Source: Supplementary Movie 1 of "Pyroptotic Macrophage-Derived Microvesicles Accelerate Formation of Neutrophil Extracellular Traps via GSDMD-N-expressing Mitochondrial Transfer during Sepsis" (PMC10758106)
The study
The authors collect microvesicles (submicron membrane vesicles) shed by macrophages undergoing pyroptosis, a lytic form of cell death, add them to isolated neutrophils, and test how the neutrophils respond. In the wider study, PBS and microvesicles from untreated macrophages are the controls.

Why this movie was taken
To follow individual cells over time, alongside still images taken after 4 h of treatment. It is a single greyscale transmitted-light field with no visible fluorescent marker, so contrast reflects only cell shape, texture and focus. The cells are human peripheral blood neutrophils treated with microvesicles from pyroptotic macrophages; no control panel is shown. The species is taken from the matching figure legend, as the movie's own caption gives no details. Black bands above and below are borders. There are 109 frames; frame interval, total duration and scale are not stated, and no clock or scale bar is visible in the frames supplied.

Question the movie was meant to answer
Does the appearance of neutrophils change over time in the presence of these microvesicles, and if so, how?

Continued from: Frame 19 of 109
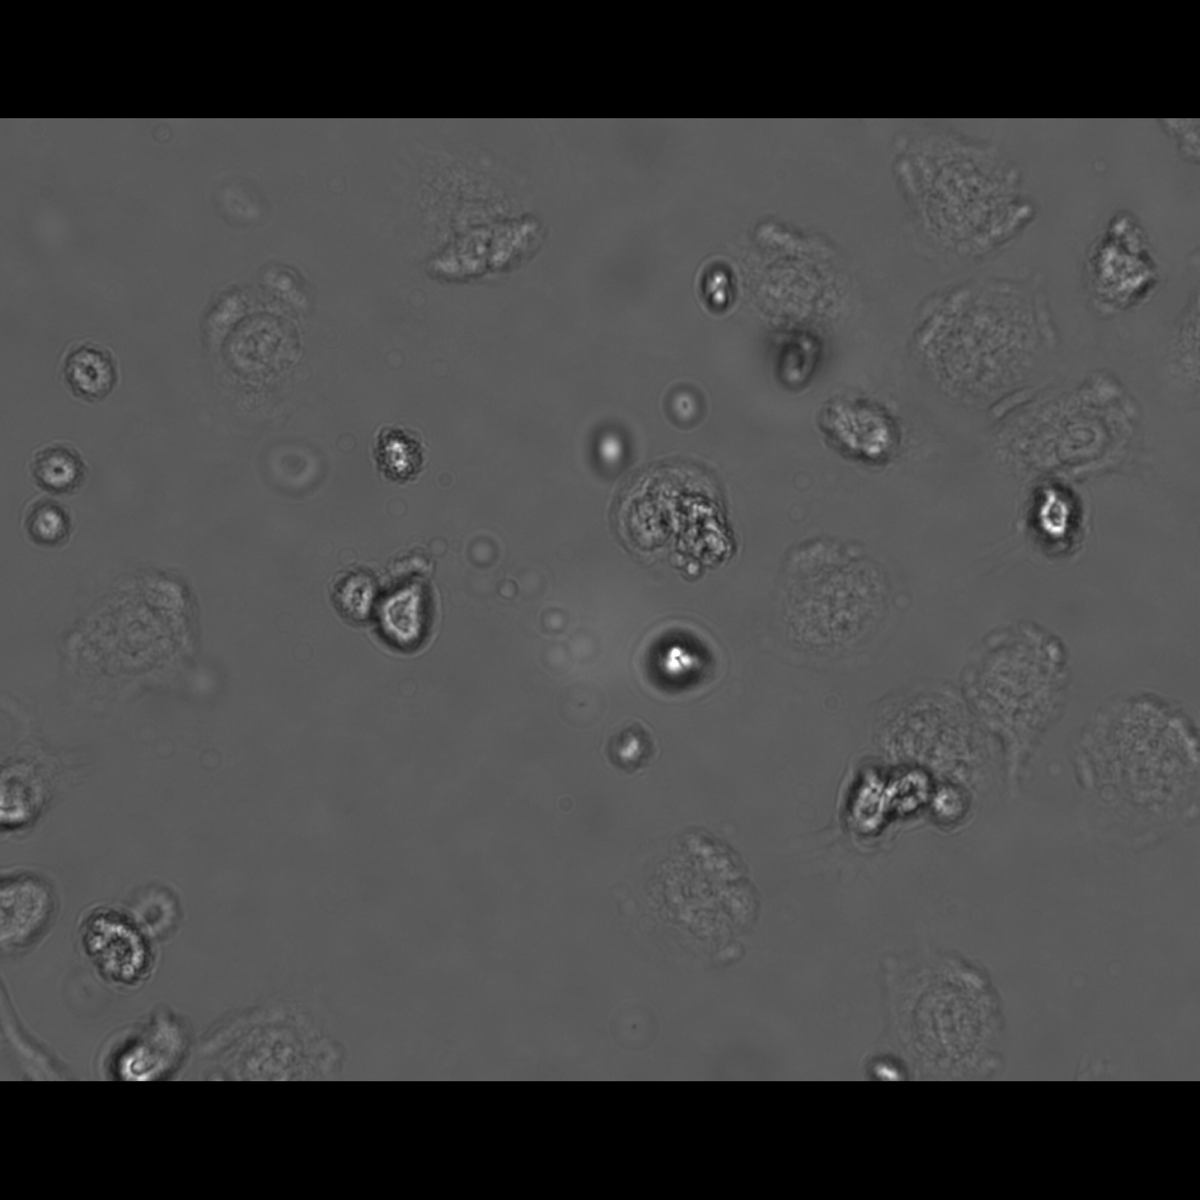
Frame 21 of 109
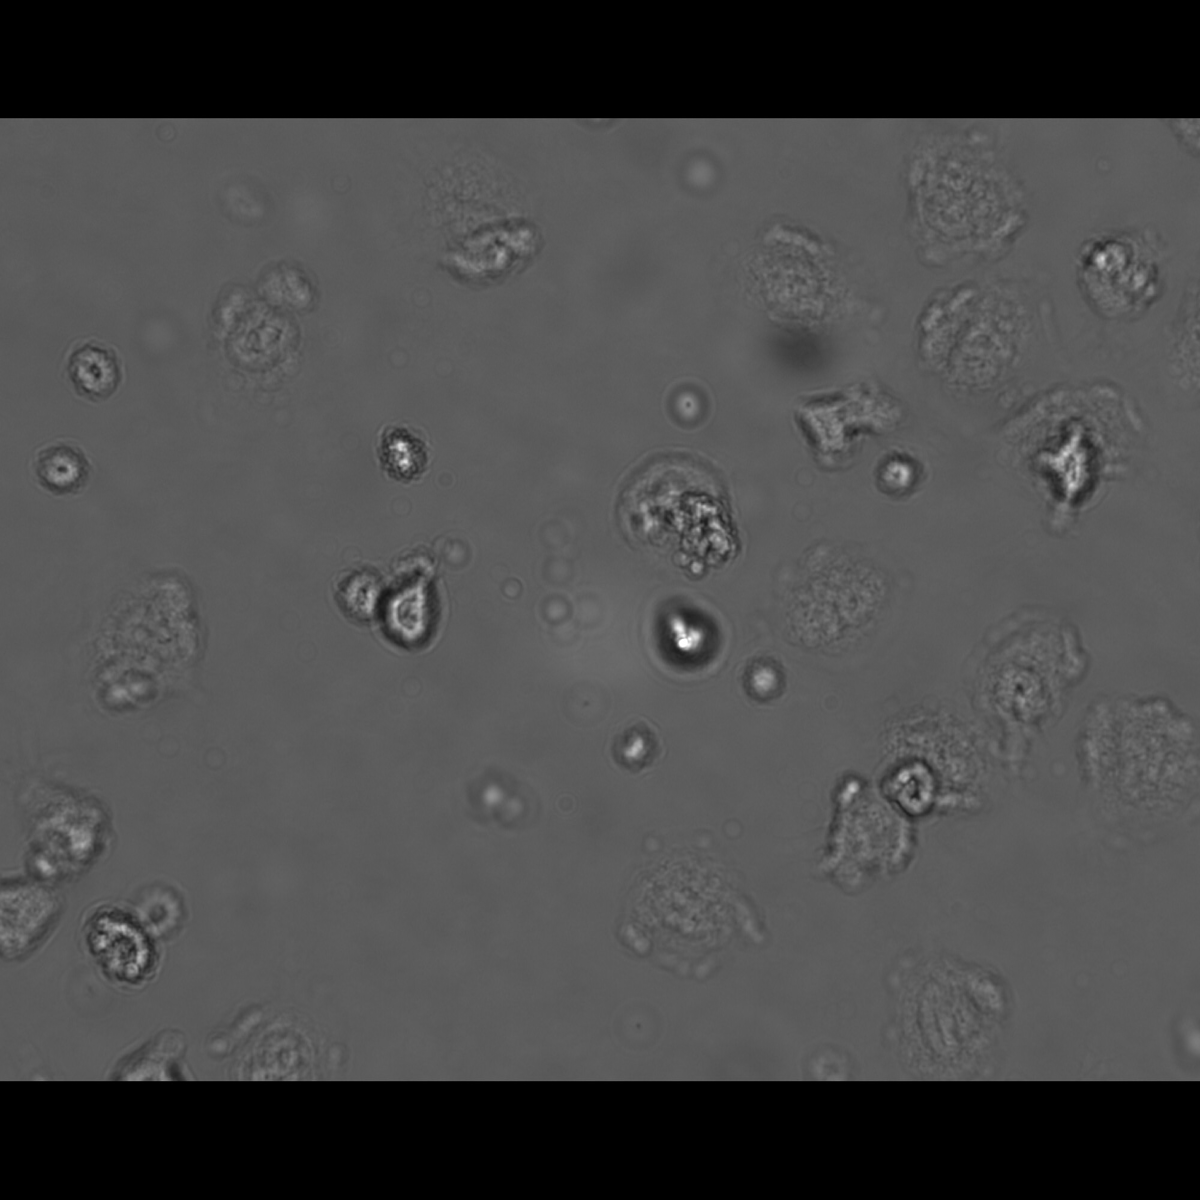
Adherent neutrophils are again trading compact shapes for spread ones, and their contacts remain negotiable. The low neutrophil first contracts against its small refractile neighbour, then flattens into a broad sheet with a knob at one corner, leaving that neighbour intact beside it. Engulfment is therefore not the outcome so far, and new actin-driven adhesion is the likelier explanation.

Near the centre right, one thick cell passes from oval to wedge to a flat, angular form as it advances. The other moves onto its flat neighbour's footprint, trailing a short tail. It probably crawls over or under that cell, whose outline persists.

The flat cell low in the field redistributes its one-sided lobes around its rim, and the upper-left flat cell spreads then regathers its ridge within two frames, so both remain contractile. Small spheres near the first's edge could be blebs or debris.

The clustered granular mass remains distinct beside its smooth-rimmed partner. No lysis or NET release is evident.

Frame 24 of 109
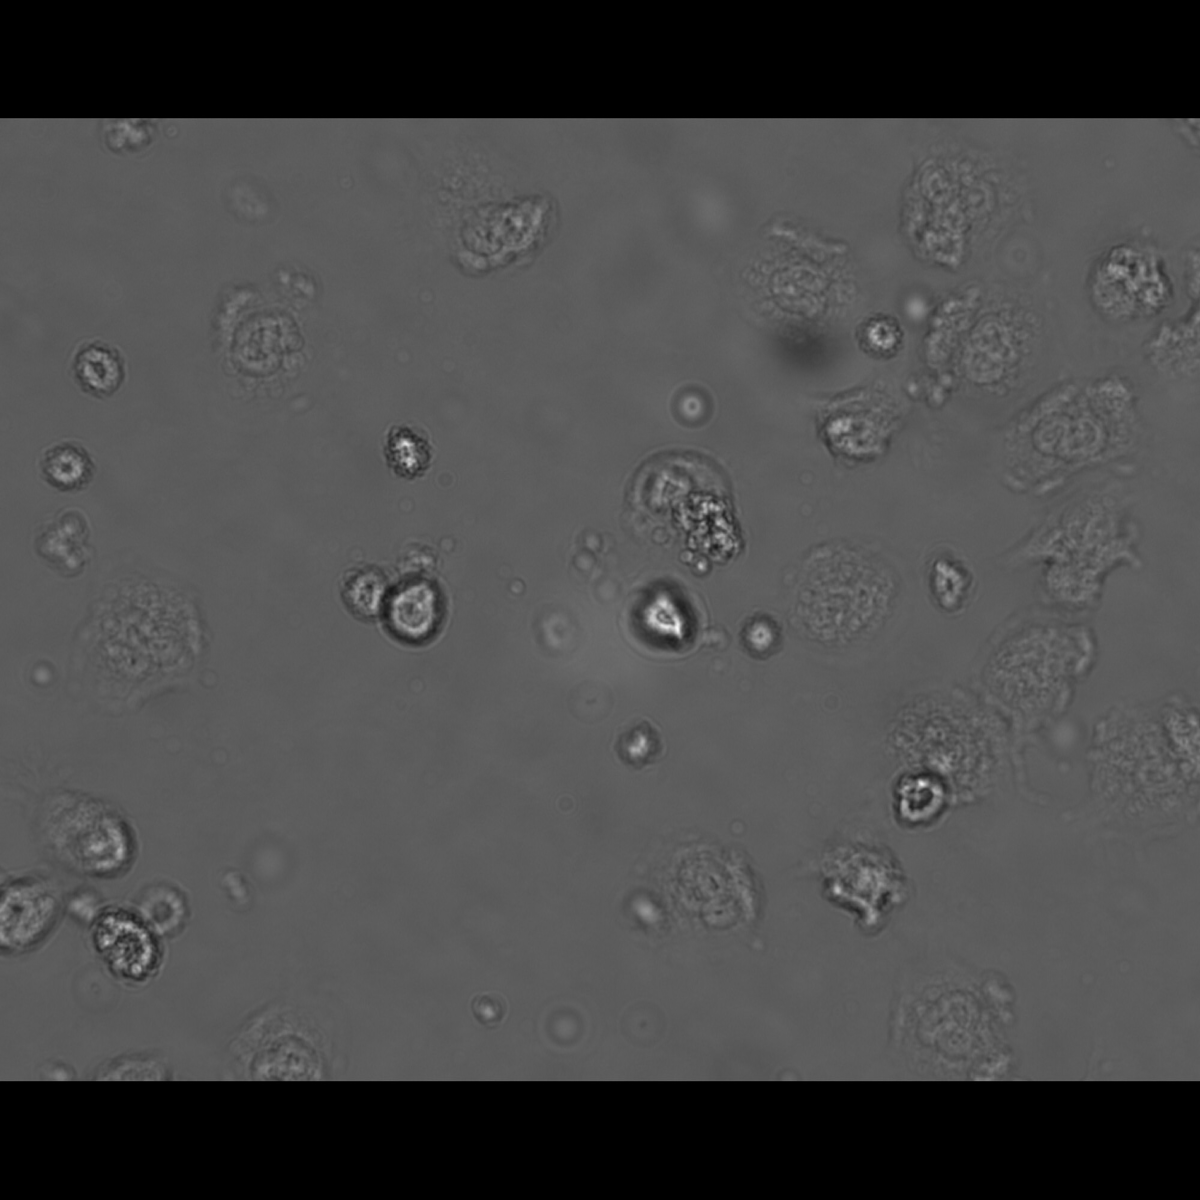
The neutrophils' contacts are giving way to renewed crawling, with neither partner visibly damaged. The low neutrophil frees itself from its small refractile neighbour, contracts quickly, then ruffles farther off with a pointed projection, so that contact was adhesion or sampling rather than uptake. The thick cell on its flat neighbour rounds up, then within one frame moves off and flattens into a ragged, angular sheet. The flat cell left behind keeps its margin, supporting passage over or under it. The other thick cell narrows, then broadens again without net progress.

The tall flat cell's tail is drawn into a thin, curved strand, probably a retraction fibre as its rear releases. Farther left, a flat cell spreads its thick lobes into an even, granular disc, while a neighbour lower down rounds up.

Rounded internal contours now show in several flat cells. These may be nuclei revealed by thinning; loss of nuclear lobes would suggest early NET formation, but unlabelled contrast cannot establish that. No lysis or chromatin release is evident.

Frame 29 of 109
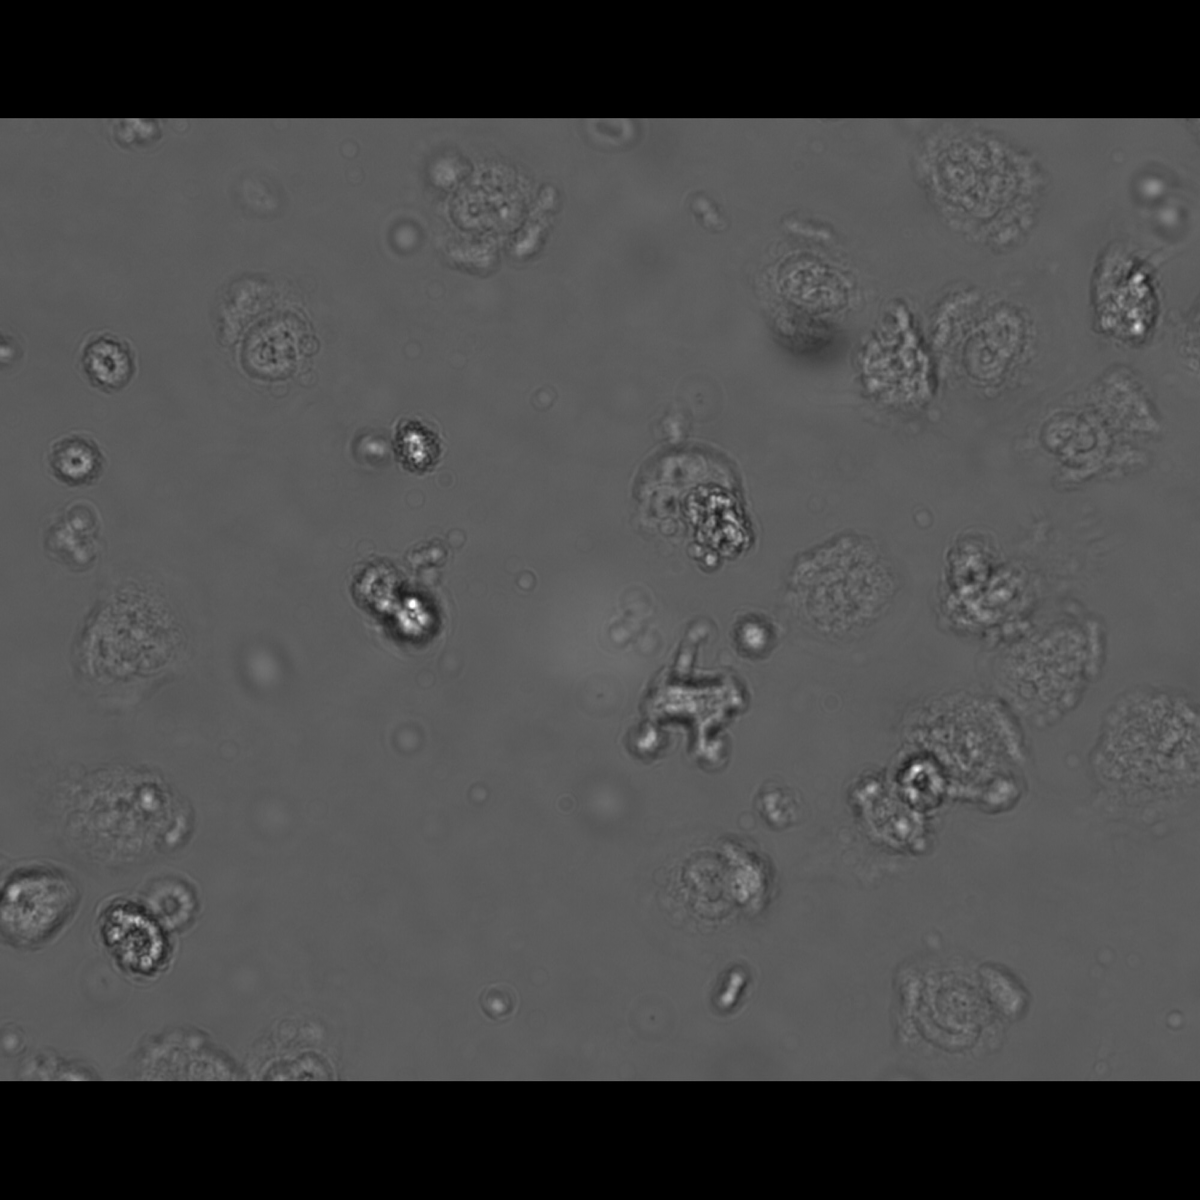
Rounded neutrophils here still hold enough actin machinery and membrane reserve to spread rapidly. The refractile cell below the clustered granular mass stays compact for several frames, shifting slightly, then within one frame flattens into a branched body with several arms. One narrow arm reaches toward the cluster, and another meets a small refractile body. The simplest explanation is sudden adhesion with uneven actin protrusion and partial retraction between anchors; the arms keep defined edges, which argues against diffuse chromatin release.

The cell that had rounded at the lower left spreads again at once, then settles into a granular disc. The low neutrophil fans out, contracts, and returns to its small refractile neighbour, so its release was temporary. The thick cell farther right gathers itself against another small refractile cell and by frame 29 overlaps it, while a compact cell left of the cluster presses onto the small cell it has touched since the start. Either could be spreading over its partner or the beginning of engulfment; internalisation is not shown.

Rounded, probably nuclear contours are clearer in more flat cells. Chromatin decondensation would fit, but so would thinning or focus, and their margins still remodel. No lysis is evident.

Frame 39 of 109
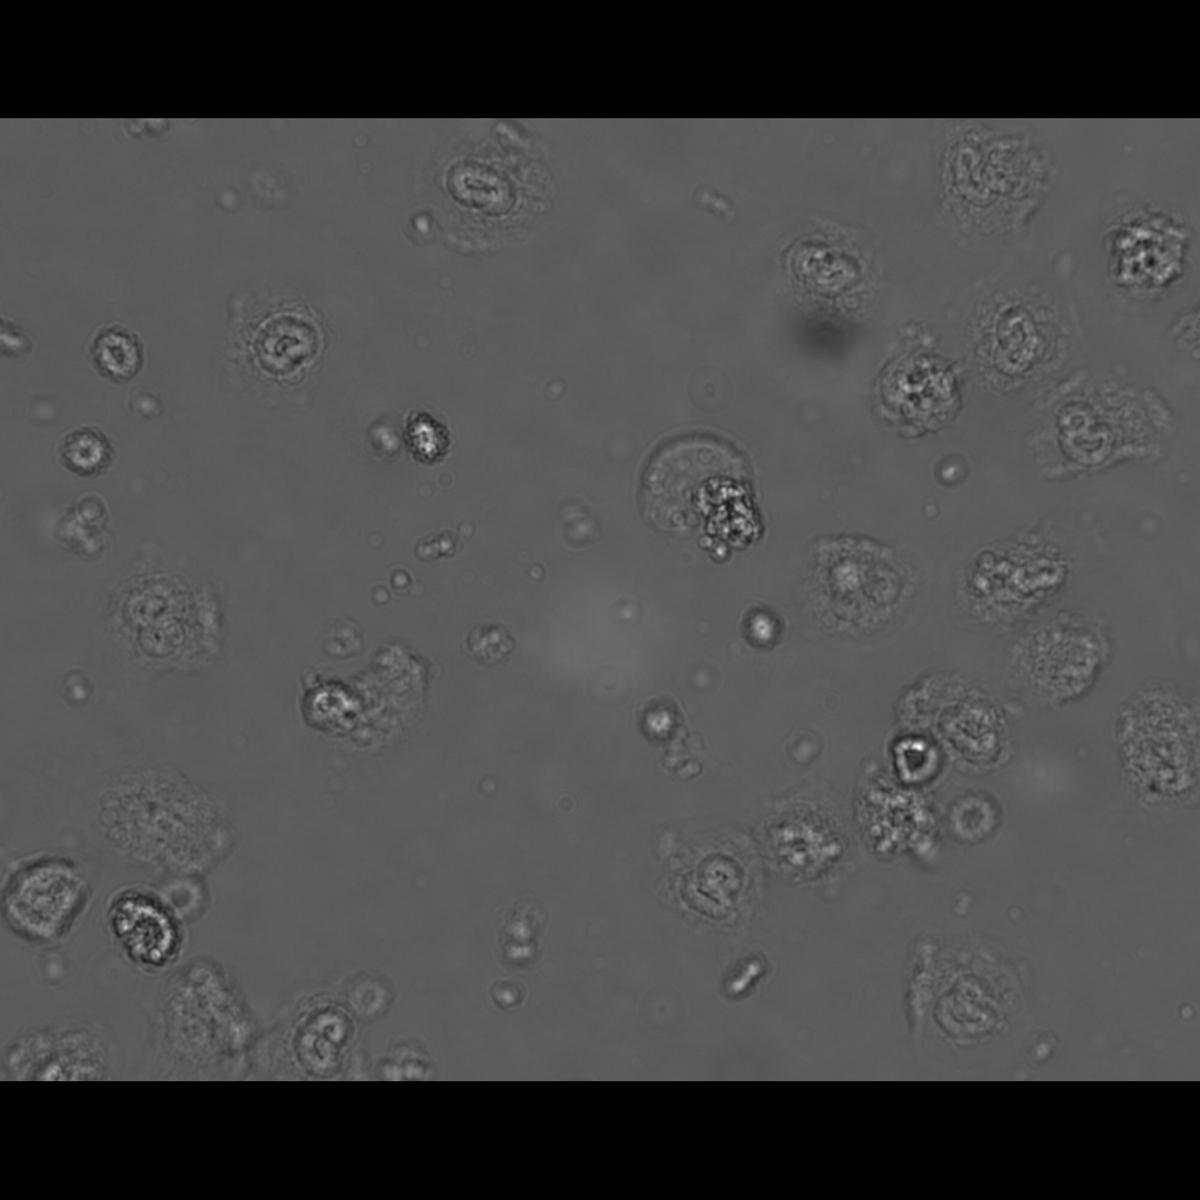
The population is shifting from crawling shapes toward broad, centred, granular discs. The branched neutrophil swings its arms into a curved band, leaves the refractile body behind and settles as a disc beside the low flat cell. The low neutrophil climbs over its refractile neighbour, slips off at frame 32 and becomes knobbly; that neighbour alternates between ring and narrow edge-on profiles, so it is probably a red cell, not a neutrophil.

Two neutrophils may take up smaller cells. Left of the cluster, the compact cell covers its long-attached small neighbour at frame 30, then spreads into a sheet carrying a refractile body of similar size. The thick cell at the centre right has covered its own small partner, which no longer shows separately from frame 30. Engulfment would fit, but the refractile body could be the first cell's own thick part, and the second partner could have been dislodged.

Several flat cells lose their thick marginal lobes, leaving a thin skirt around rounded, probably nuclear contours. Many keep inner folds, so flattening alone could reveal them.

The smooth-rimmed cell in the cluster goes further: its nuclear lobes, visible at frame 29, fade by about frame 34, leaving a stationary dome with an even interior. Nuclear breakdown with swelling would explain this. No clear rupture or chromatin release is visible.

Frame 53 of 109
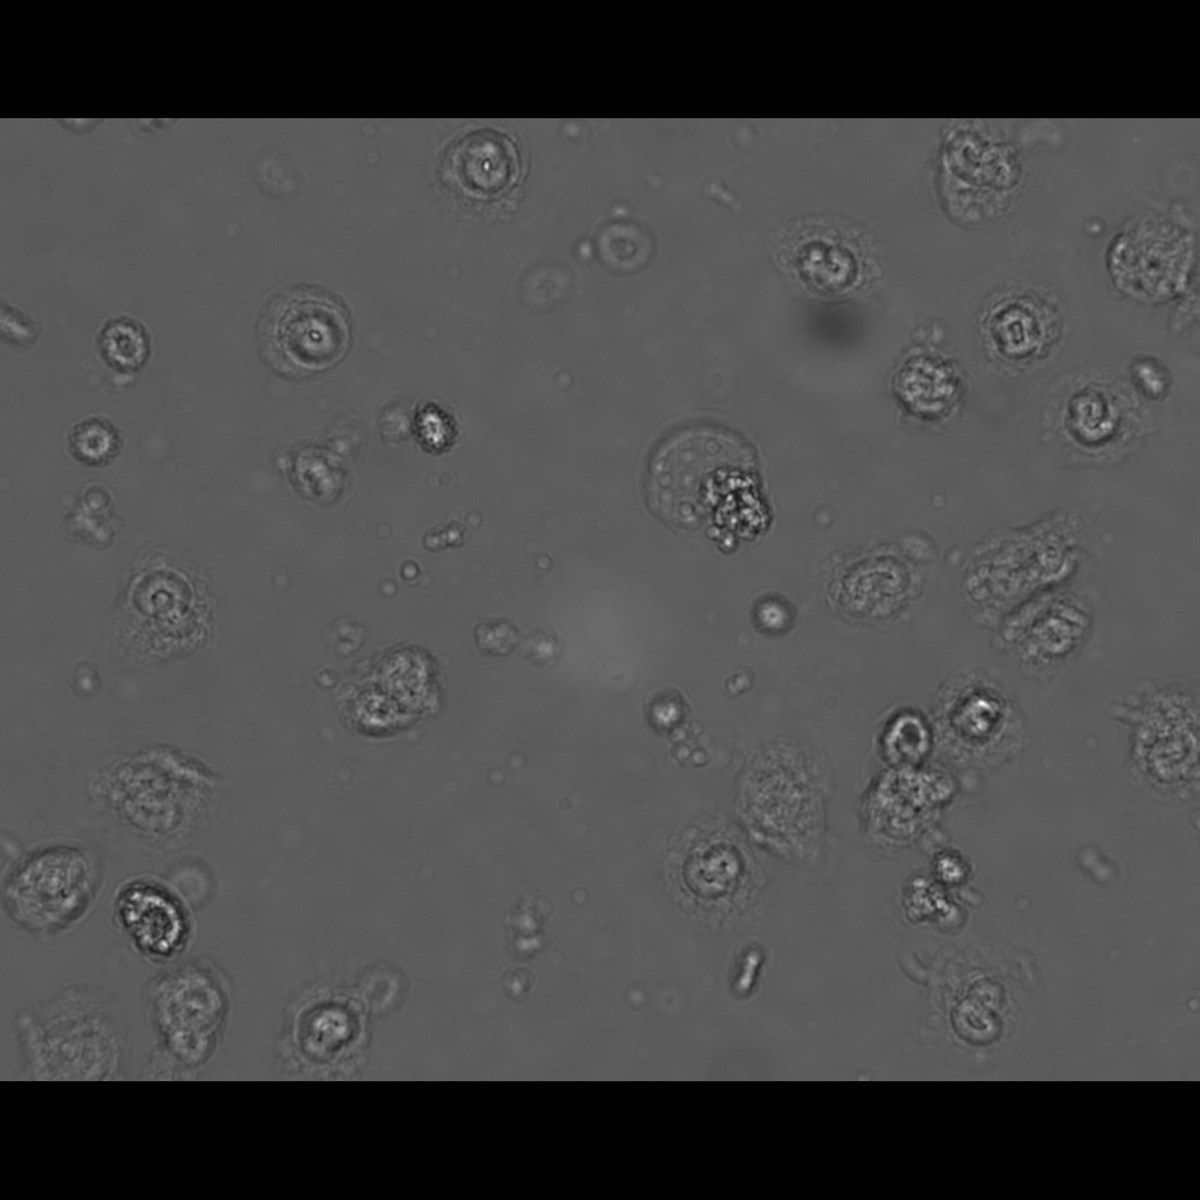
More neutrophils are giving up their broad, irregular sheets for smaller, centred shapes, as adhesion and lamellar protrusion wane. Cells now hold their places: the overlap of cell footprints four frames apart rises from about 0.62 before frame 32 to about 0.75, yet their interiors and edges keep changing as much as before, so most are staying put rather than dead. The angular cell on the far right gradually draws its sheet back into a narrow skirt. Two cells in the upper left become nearly circular, with a smooth rim around a ring-like, probably nuclear contour and a bright central point. Nuclear rounding during early NET formation would fit, but the rings do not visibly swell to fill the cells.

The shift is not uniform. Near the lower right group, one knobbly cell spreads within a few frames into a thin granular disc. In the sheet left of the cluster, the refractile body loses its separate outline by about frame 43 and the whole cell then thickens. The body may have been an engulfed neighbour or the cell's own contracted mass.

The dome in the cluster barely moves, its rim pales slightly and small vesicle-like bodies appear inside, supporting ballooning death with cytoplasmic dilution. No abrupt rupture or clear chromatin release is visible.

